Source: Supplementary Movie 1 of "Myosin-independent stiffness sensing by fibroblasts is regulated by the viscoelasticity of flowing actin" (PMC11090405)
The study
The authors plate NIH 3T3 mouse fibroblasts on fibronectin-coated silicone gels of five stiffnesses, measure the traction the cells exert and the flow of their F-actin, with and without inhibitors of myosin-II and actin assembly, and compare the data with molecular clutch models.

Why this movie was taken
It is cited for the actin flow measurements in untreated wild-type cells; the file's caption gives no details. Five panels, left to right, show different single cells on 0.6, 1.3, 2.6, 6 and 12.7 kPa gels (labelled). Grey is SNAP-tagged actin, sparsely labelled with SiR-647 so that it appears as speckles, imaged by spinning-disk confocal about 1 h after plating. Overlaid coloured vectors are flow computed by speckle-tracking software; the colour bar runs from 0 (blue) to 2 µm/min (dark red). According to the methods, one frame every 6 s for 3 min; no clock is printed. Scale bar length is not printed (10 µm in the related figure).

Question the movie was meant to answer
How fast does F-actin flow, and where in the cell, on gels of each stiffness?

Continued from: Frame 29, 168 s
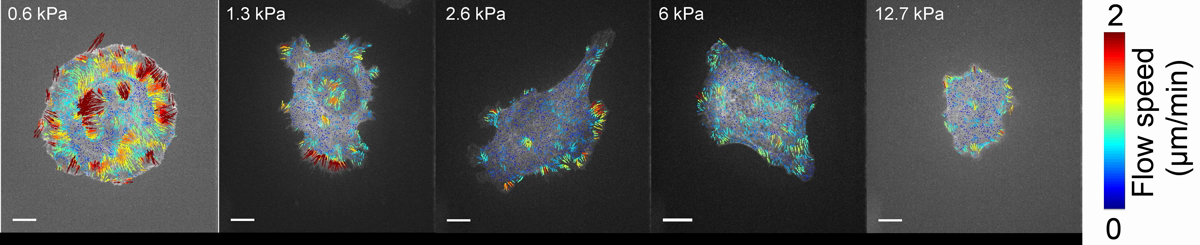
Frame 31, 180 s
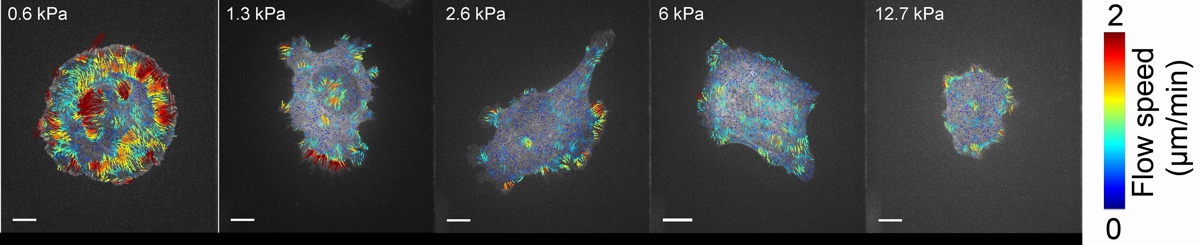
The fibroblasts show no new change in actin flow here. Vectors in all five cells keep the same lengths and directions from 168 to 180 s, although the actin pictures beneath them are new exposures and speeds earlier shifted within tens of seconds. The actin probably did not become steady in every cell at once; the tracking more likely averages several frames and reuses its last complete map at the movie's end, as the matching opening maps also suggest. Speed changes in this movie are therefore dated only to within about 20 s.

Over the three minutes, the 0.6 kPa cell sustains the broadest inward treadmill around a nearly stationary edge. The 1.3 kPa cell limits fast flow mainly to protrusions that lose most of it while the larger one withdraws. The 2.6 kPa cell moves its activity from its lower margin to one flank, the 12.7 kPa cell keeps small edge patches around a nearly still body, and the 6 kPa cell flows at about 0.5 µm/min throughout. Softness goes with broad flow here, but one cell per gel cannot establish a trend or reveal clutch state.

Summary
Fibroblasts assemble actin at their edges, and polymerisation and myosin-II pull drive the network rearward. Integrin-based clutches resist this flow and transmit force to the gel. For three minutes the 0.6 kPa cell sustained inward flow around much of its periphery, often at the 2 µm/min ceiling, with a slower but patchy interior. Its edge barely moved, so assembly probably roughly balanced flow. Sectors changed speed independently: one inner patch faded by 48 s, two lower clusters built up by 96 s, and the upper flank sped up by 138 s and slowed again by 150 s. The 1.3 kPa cell behaved differently: its two fast protrusions lost most of their fast flow, and the larger one's edge withdrew about 4–5 µm, so assembly there fell behind inward flow. The 2.6 kPa cell's activity moved from its lower margin to one flank. The 6 kPa cell flowed at about 0.5 µm/min from edge to centre, while the 12.7 kPa cell lost and regained small fast edge patches. Clutch release, assembly and myosin pull cannot be separated within the 0.6 kPa sectors. Some pictures are repeats and show nothing new: 18 s repeats 12 s, 66 s repeats 24 s and 132 s repeats 72 s in all cells; 102 s repeats 78 s and 144 s repeats 108 s in the 0.6 and 1.3 kPa cells. Each flow map also averages several frames, so times are approximate and the identical final maps do not show that flow became steady.

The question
The movie answers partly. Flow is fastest at edges and protrusions in four of the five cells. Typical speeds in the outer 5 µm and beyond 10 µm inside are about 1.4 and 0.6 µm/min on 0.6 kPa, 0.8 and 0.4 on 1.3 kPa (the edge falling from about 1.0 to 0.6 over the movie), 0.5 and 0.25 on 2.6 kPa, 0.5 and 0.5 on 6 kPa, and 0.6 and 0.2 on 12.7 kPa. Fast patches reach the ceiling in the 0.6, 1.3, 2.6 and 12.7 kPa cells, so their peaks are underestimated. Edge flow is therefore fastest and broadest on the softest gel, lowest on 2.6 and 6 kPa and slightly higher again on 12.7 kPa, but one cell per gel and uncertain tracking prevent a stiffness relationship.

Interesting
First, fast flow goes with a still edge in the 0.6 kPa cell but with a withdrawing edge in the 1.3 kPa protrusion. Assembly rate is inward flow plus edge advance, so the 1.3 kPa protrusion must be adding actin more slowly than it loses it inward. I am confident of the withdrawal and fairly confident of the imbalance, but not of its cause, which could be weaker Arp2/3-driven assembly or stronger myosin pull. Imaging flow, edge position and traction together, with separate Arp2/3 and myosin inhibition, would test it.

Second, flow on one flank of the 0.6 kPa cell falls to about 0.5 µm/min at 9–12 µm inside the edge throughout the movie, while speeds outside that limit vary (10 µm scale bar assumed). Recently plated 3T3 fibroblasts can have wide lamellipodia, with fast flow ending where focal adhesions form (PMC2535565), so this may be the same boundary. Confidence is moderate for the limit and low for its identity; label paxillin, Arp2/3 and myosin, and check kymographs.

Third, the softest-gel cell covers about 2,800 µm² and the stiffest-gel cell about 950 µm², whereas fibroblasts often spread more on stiffer gels. Spreading stage or shape, rather than stiffness, may therefore shape the flow pattern, as may the 6 kPa cell's lack of an edge-to-centre gradient. The size difference is clear, its meaning very uncertain; compare many cells on area-matched micropatterns and follow spreading over time.

